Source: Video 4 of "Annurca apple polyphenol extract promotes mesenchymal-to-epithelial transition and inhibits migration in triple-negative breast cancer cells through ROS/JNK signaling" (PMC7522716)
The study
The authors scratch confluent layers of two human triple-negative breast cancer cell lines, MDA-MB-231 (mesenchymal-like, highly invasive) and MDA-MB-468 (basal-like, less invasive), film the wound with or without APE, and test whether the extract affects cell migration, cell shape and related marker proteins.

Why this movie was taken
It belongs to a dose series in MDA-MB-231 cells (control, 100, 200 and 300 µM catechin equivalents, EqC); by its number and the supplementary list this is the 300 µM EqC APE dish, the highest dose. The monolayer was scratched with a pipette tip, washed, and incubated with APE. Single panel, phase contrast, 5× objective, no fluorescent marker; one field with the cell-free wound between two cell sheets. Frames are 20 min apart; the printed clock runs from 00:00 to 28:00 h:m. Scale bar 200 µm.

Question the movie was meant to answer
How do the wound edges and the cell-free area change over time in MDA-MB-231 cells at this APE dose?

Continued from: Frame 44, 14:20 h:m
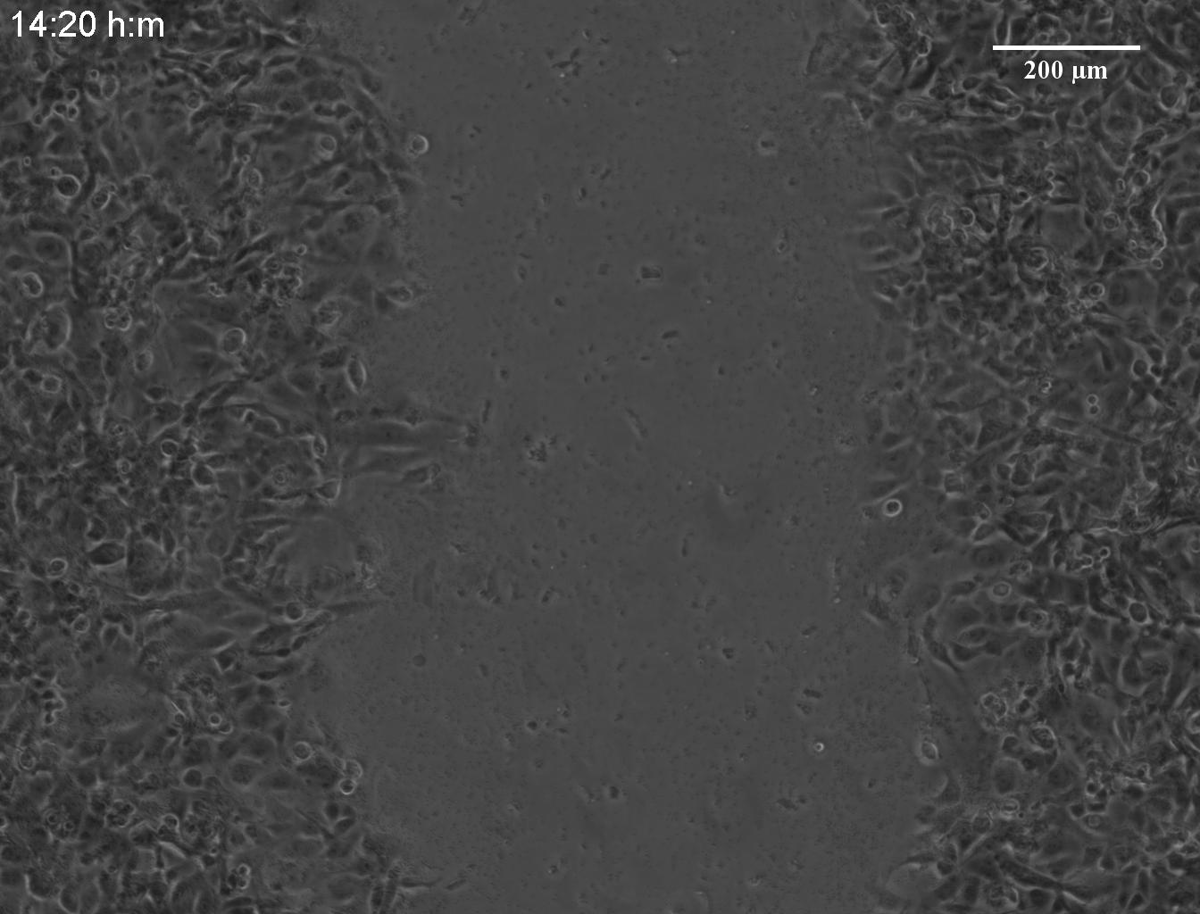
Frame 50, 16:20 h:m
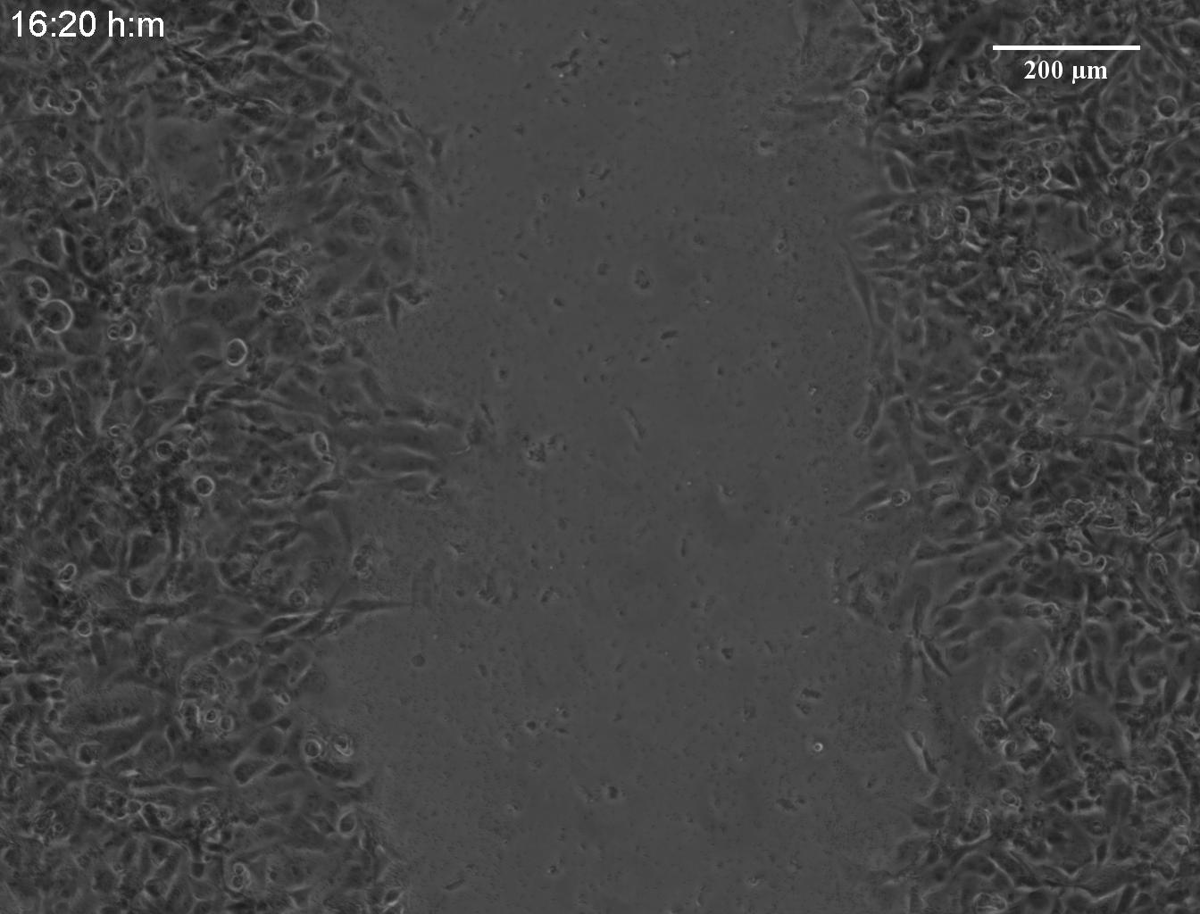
The cells keep advancing at 300 µM EqC, but many edge cells now point along the wound rather than into it. Midway up the right-hand front, cells move inward by roughly 20 to 40 µm, then stretch parallel to the border from about 15:00, some joining end to end. Tension along the edge or weak front-rear polarity could explain this, and crawling sideways would close little gap. Near the top, the shortened spindles extend again by about 15:40, so their withdrawal was temporary. The central left-hand leaders hardly gain, while the slender cell below them reaches about 40 µm farther, its tip arriving at a streak of residue.

The upper left-hand front cell, round since 13:40, pinches in two by 14:40. Its daughters are round at 15:00, spindle-shaped at 15:20 and separate by 15:40, one of them becoming a front cell. Division here supplies cells directly to the edge.

The long-round right-hand cell shrinks and loses its bright outline around 15:00, and a small round body then sits on the rear of a tapered cell that had lain beside it for hours. A neighbour moving under a dead or loosely attached cell fits this better than respreading. Neither sheet detaches.

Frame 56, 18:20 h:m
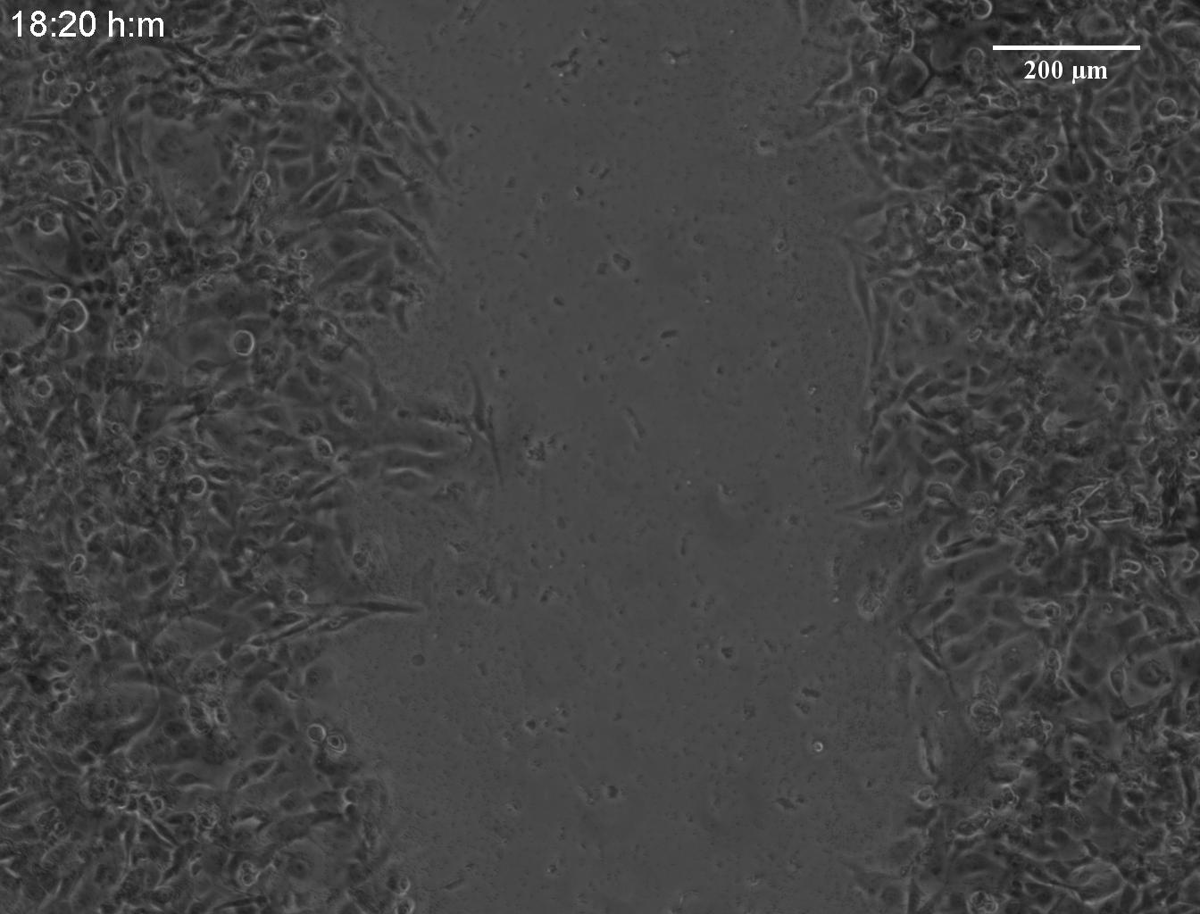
At 300 µM EqC the cells remain motile, but they now reshape and turn more than they advance: most of either front gains under about 20 µm, and the gap is still roughly 500 to 750 µm wide. Midway down the left-hand border, the foremost leader, compact at 16:20 beside its residue, stretches by about 17:40 into a long spindle lying along the wound, across the direction of closure. The upper left-hand cells and the right-hand border spindles also align with the edge. Such turning probably spends motility sideways; edge tension, competing protrusions or contact with residue could cause it. In the untreated companion dish, edge cells also lie along the gap late in closure, so alignment by itself is not an effect of the extract.

The slender cell below the left-hand leaders holds its tip almost still at the residue streak while its thicker body moves up into the process. This suggests that its front adhesions hold as the rear contracts. Across the wound, a flat cell low on the front becomes rounded by about 17:40 and is still round at 18:20; mitosis or loosened adhesion could explain this, and no daughters are visible. Neither sheet detaches, so stalling here does not reflect mass cell loss.

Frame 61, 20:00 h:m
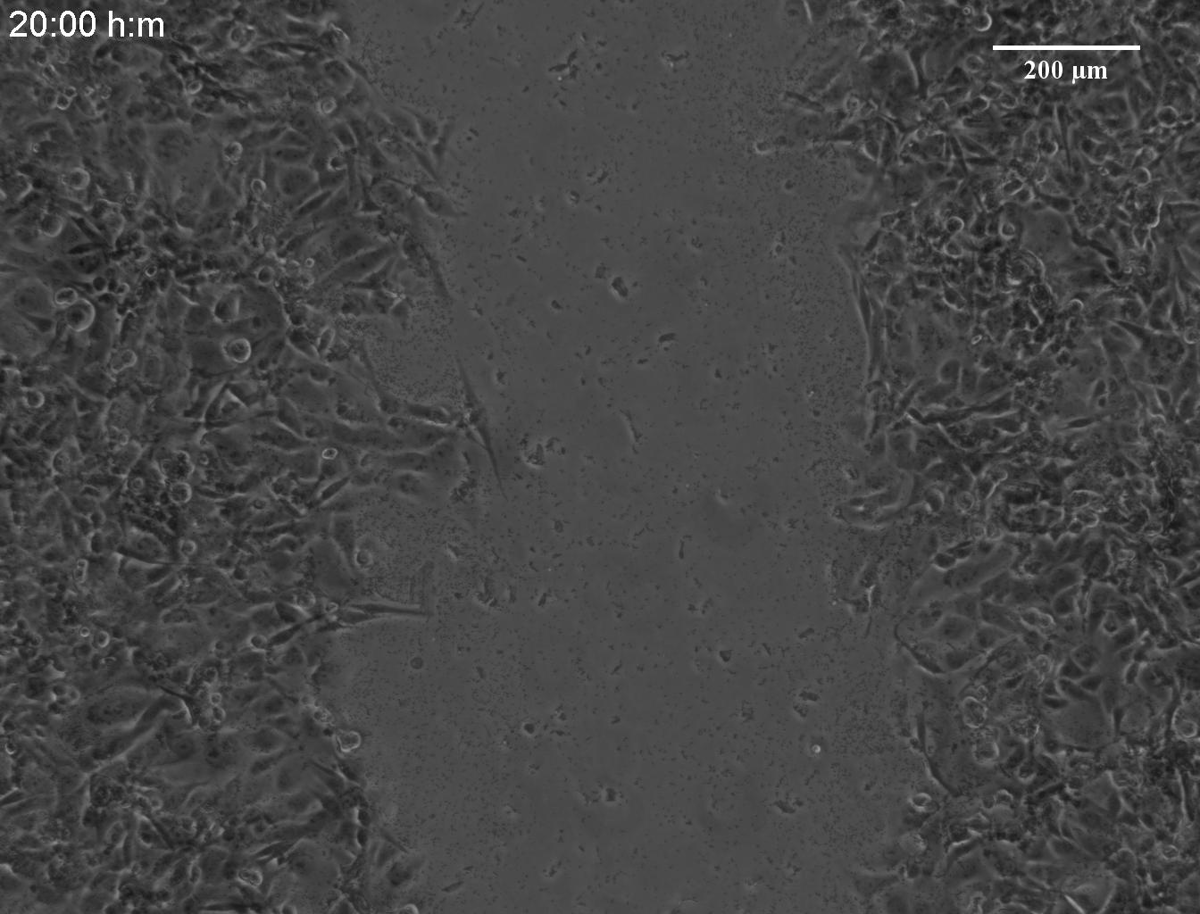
At 300 µM EqC the cells still move actively but close almost no wound: most of both fronts gain under about 20 µm, and the gap runs from roughly 440 µm at its narrowest to 750 µm. On the left-hand side, the foremost leader stays stretched along the wound. An edge-aligned spindle above has lengthened toward it by 20:00, so the two nearly meet end to end across a recess still empty of cells. That fits tension or contact guidance along the edge, though neither is measurable here. The slender cell below holds its tip nearly still again.

The exception is near the top of the right-hand front, where a process reaches about 30 to 50 µm inward by about 19:20 and ends at 20:00 on a piece of residue that has lain there since early in the movie. The cell may be gripping it.

The low right-hand cell that rounded by 17:40 shows two bodies at 18:40, and two dark cells lie side by side by 19:20, sending out processes. It has therefore most likely divided, so cells can still pass through mitosis after most closure has stopped. Fine grains near the fronts look sharper at 20:00, probably from a focus shift rather than new shedding.

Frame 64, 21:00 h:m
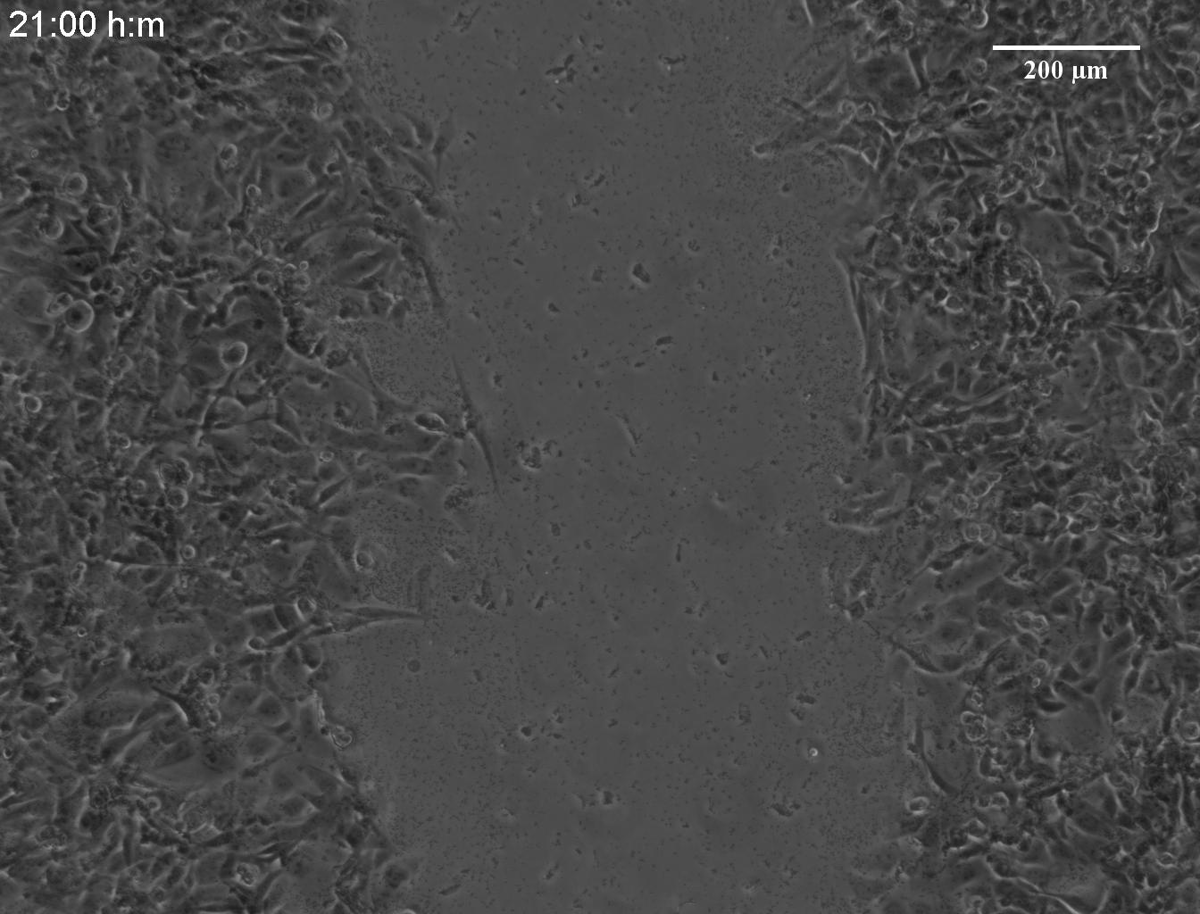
The cells at 300 µM EqC keep remodelling, but neither front makes a clear net advance this hour: most edges stay within about 10 µm, leaving the gap at roughly 440 to 750 µm. The left-hand leader holds its stretched, edge-aligned shape, and the slender cell below keeps its tip fixed beside the residue streak. Near the top of the right-hand front, the process keeps its tip on the residue while its base looks thicker, perhaps as the cell body moves into it. The contact may be anchoring it, since earlier extensions there withdrew sooner.

Just behind the left-hand leader, a spindle cell becomes oval by 20:40 and bright-rimmed by 21:00. Mitotic entry or loss of adhesion could explain this; no division is visible. Deeper in that sheet, one of two neighbouring round cells loses its bright outline between 20:20 and 20:40, and a dark, irregular shape occupies its site by 21:00. It may be respreading or collapsing; phase contrast cannot decide. Both sheets remain attached.

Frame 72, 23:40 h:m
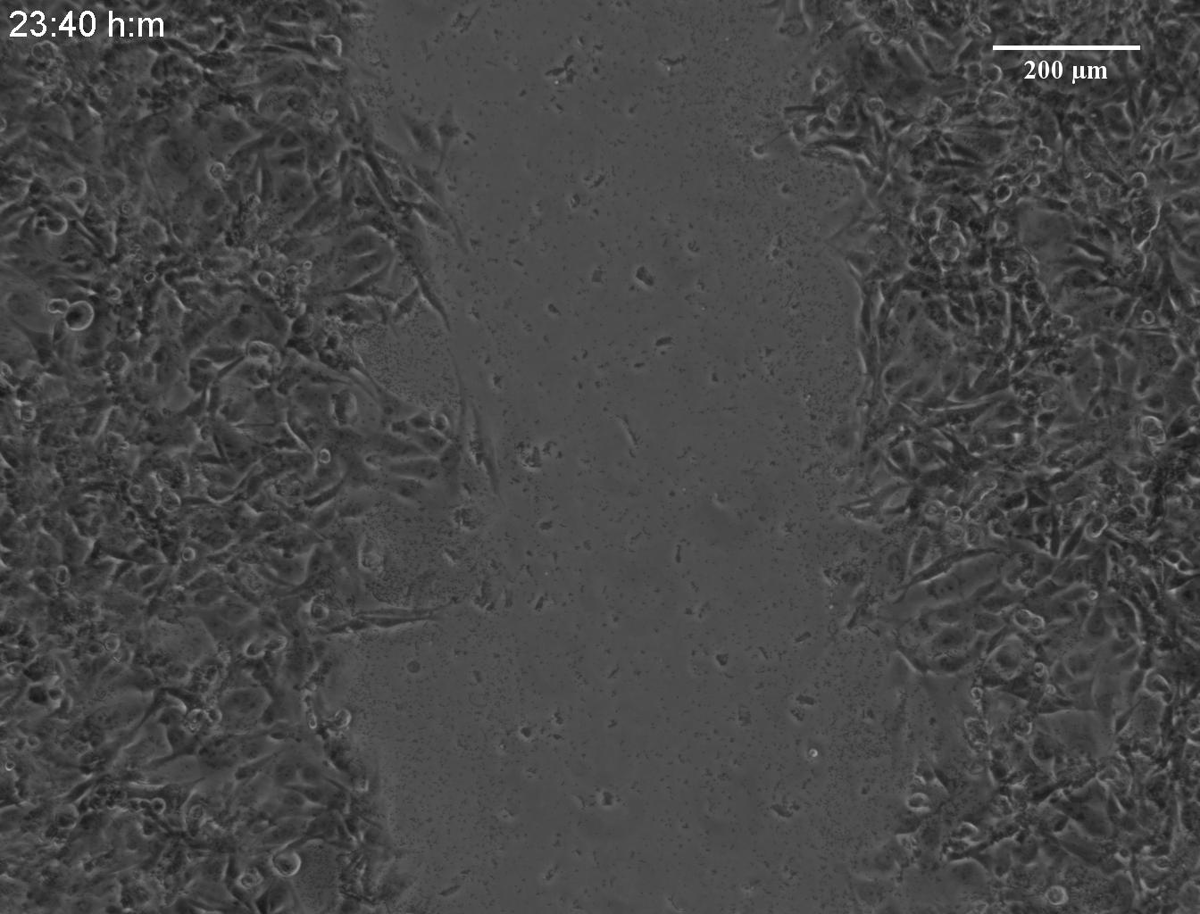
At 300 µM EqC the cells keep cycling through extension and withdrawal, with almost no net closure: the gap is still about 440 to 750 µm wide. Near the top of the right-hand front, the cell in the process holds its position until about 22:40, then rounds back by roughly 30 to 40 µm at 23:00 to 23:20, leaving a thin thread running to the residue at its old tip. The thread looks like a retraction fibre: the distant attachment held while the rest of the cell let go under contraction. Opposite, the slender left-hand cell finally moves its tip about 20 to 30 µm inward, past the residue streak, while the edge-aligned leader above hardly moves, suggesting that the machinery for crawling still works but persists in only a few cells.

The cell behind that leader rounds fully, becomes two-lobed by about 22:20, and leaves two adjacent bodies by 23:40, one already spreading. This is very probably a division, though its roughly 80 to 100 minutes from rounding to splitting are longer than in the earlier ones. Deeper in that sheet, a round cell with a neighbour's process reaching to it loses its round outline by 23:40, through respreading or collapse. Neither sheet detaches.

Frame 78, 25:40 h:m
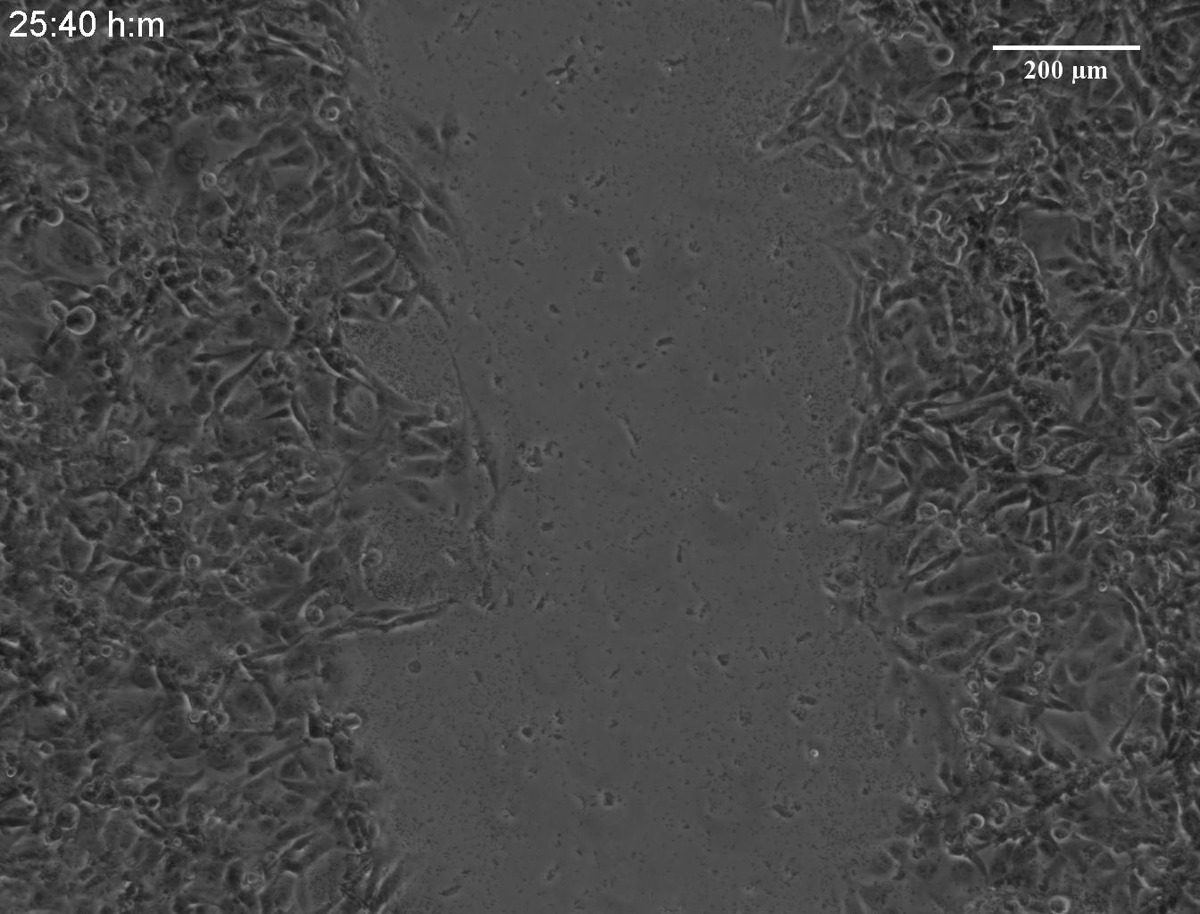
The cells at 300 µM EqC still spend most of their motility on extending and realigning, with little net closure. Near the top of the right-hand front, the withdrawn cell, or a neighbour, reaches back along the same path by roughly 30 to 50 µm by about 24:20 to 24:40 and holds again at the same residue. The actin protrusion machinery can therefore fire again after failure; probably lasting grip, rather than protrusion itself, limits gain. At the narrowest places, opposing tips are about 400 to 450 µm apart.

The left-hand leader stays stretched along the edge, its trailing process nearly meeting the spindle above. The slender cell below lengthens rearward and gains perhaps 20 µm at its tip. Of the two bodies behind the leader, one now lies as a dark spindle and the other has flattened and lost its bright rim, which supports the division.

Deeper in that sheet, the cell that lost its round outline becomes knobbly from 24:20 and ends as a granular patch by 25:40, which favours death over respreading. Inside the right-hand sheet, a smooth patch becomes sharply bounded from about 24:40: either a very flat cell or a small opening as neighbours contract. Neither sheet detaches.

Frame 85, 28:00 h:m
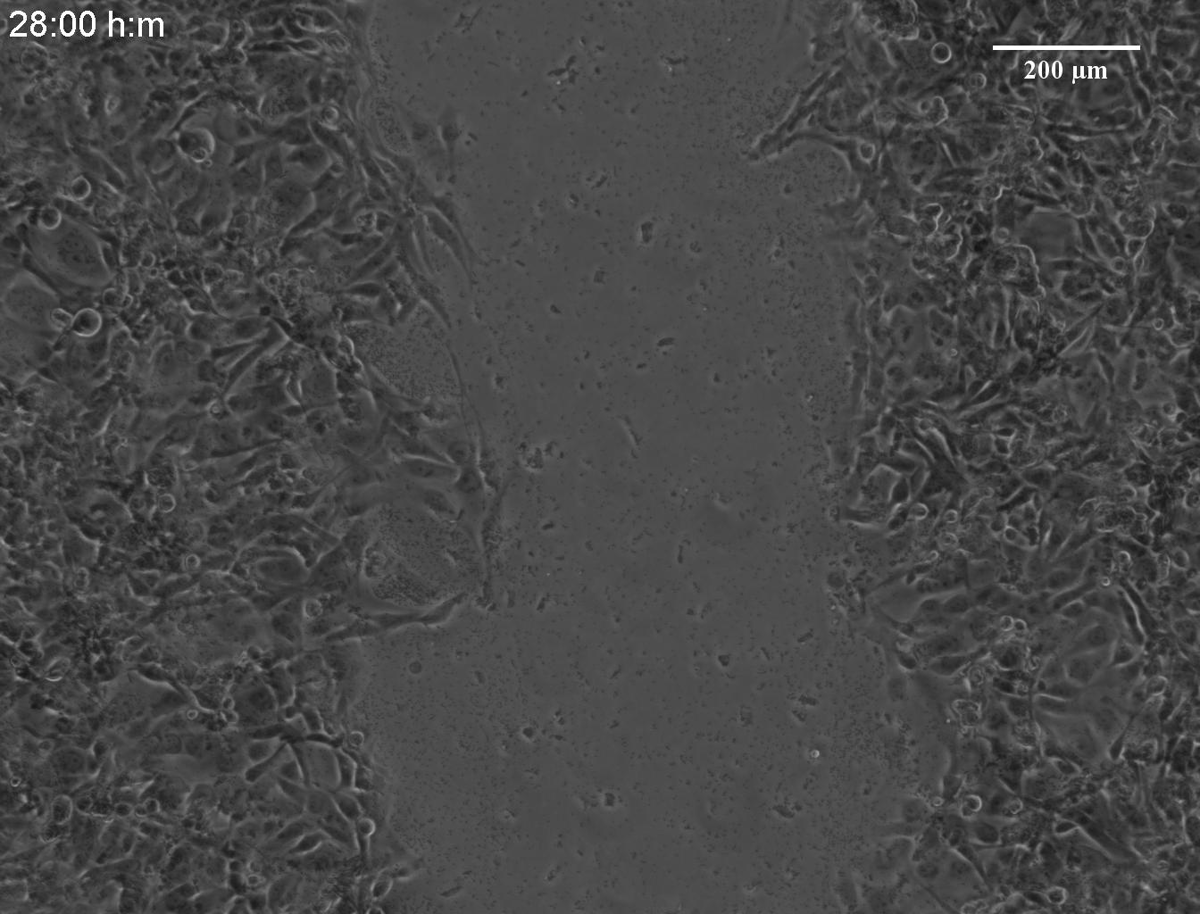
At 300 µM EqC the cells stay motile to the end of the recording but leave the wound open: the gap is still about 400 µm between the nearest tips and up to roughly 750 µm elsewhere, averaging about 510 µm against 940 µm at the start. The left-hand leader thickens and extends a process down the edge toward the slender cell's tip, nearly framing a second empty recess. Its protrusion again runs across the direction of closure, possibly guided by edge tension.

Near the top of the right-hand front, several spindles bundle along the process and broaden its end over the residue, yet it gains almost no ground; attachment there lasts for hours without becoming advance. Lower on the left, cells pull into thin, radiating spindles with clearer spaces between them, a reshaping that gains little ground. Deep in that sheet, a very large, flat cell draws in from about 26:00 and is round by 27:40, through mitotic entry or loosened adhesion.

Neither sheet detaches. In the companion films, untreated cells close a narrower wound by about 24:00, the 100 µM dish nearly closes, and the 200 µM dish still creeps inward. The late stall is therefore strongest here, which fits a dose effect, but one field per dose and unequal starting gaps keep that provisional.

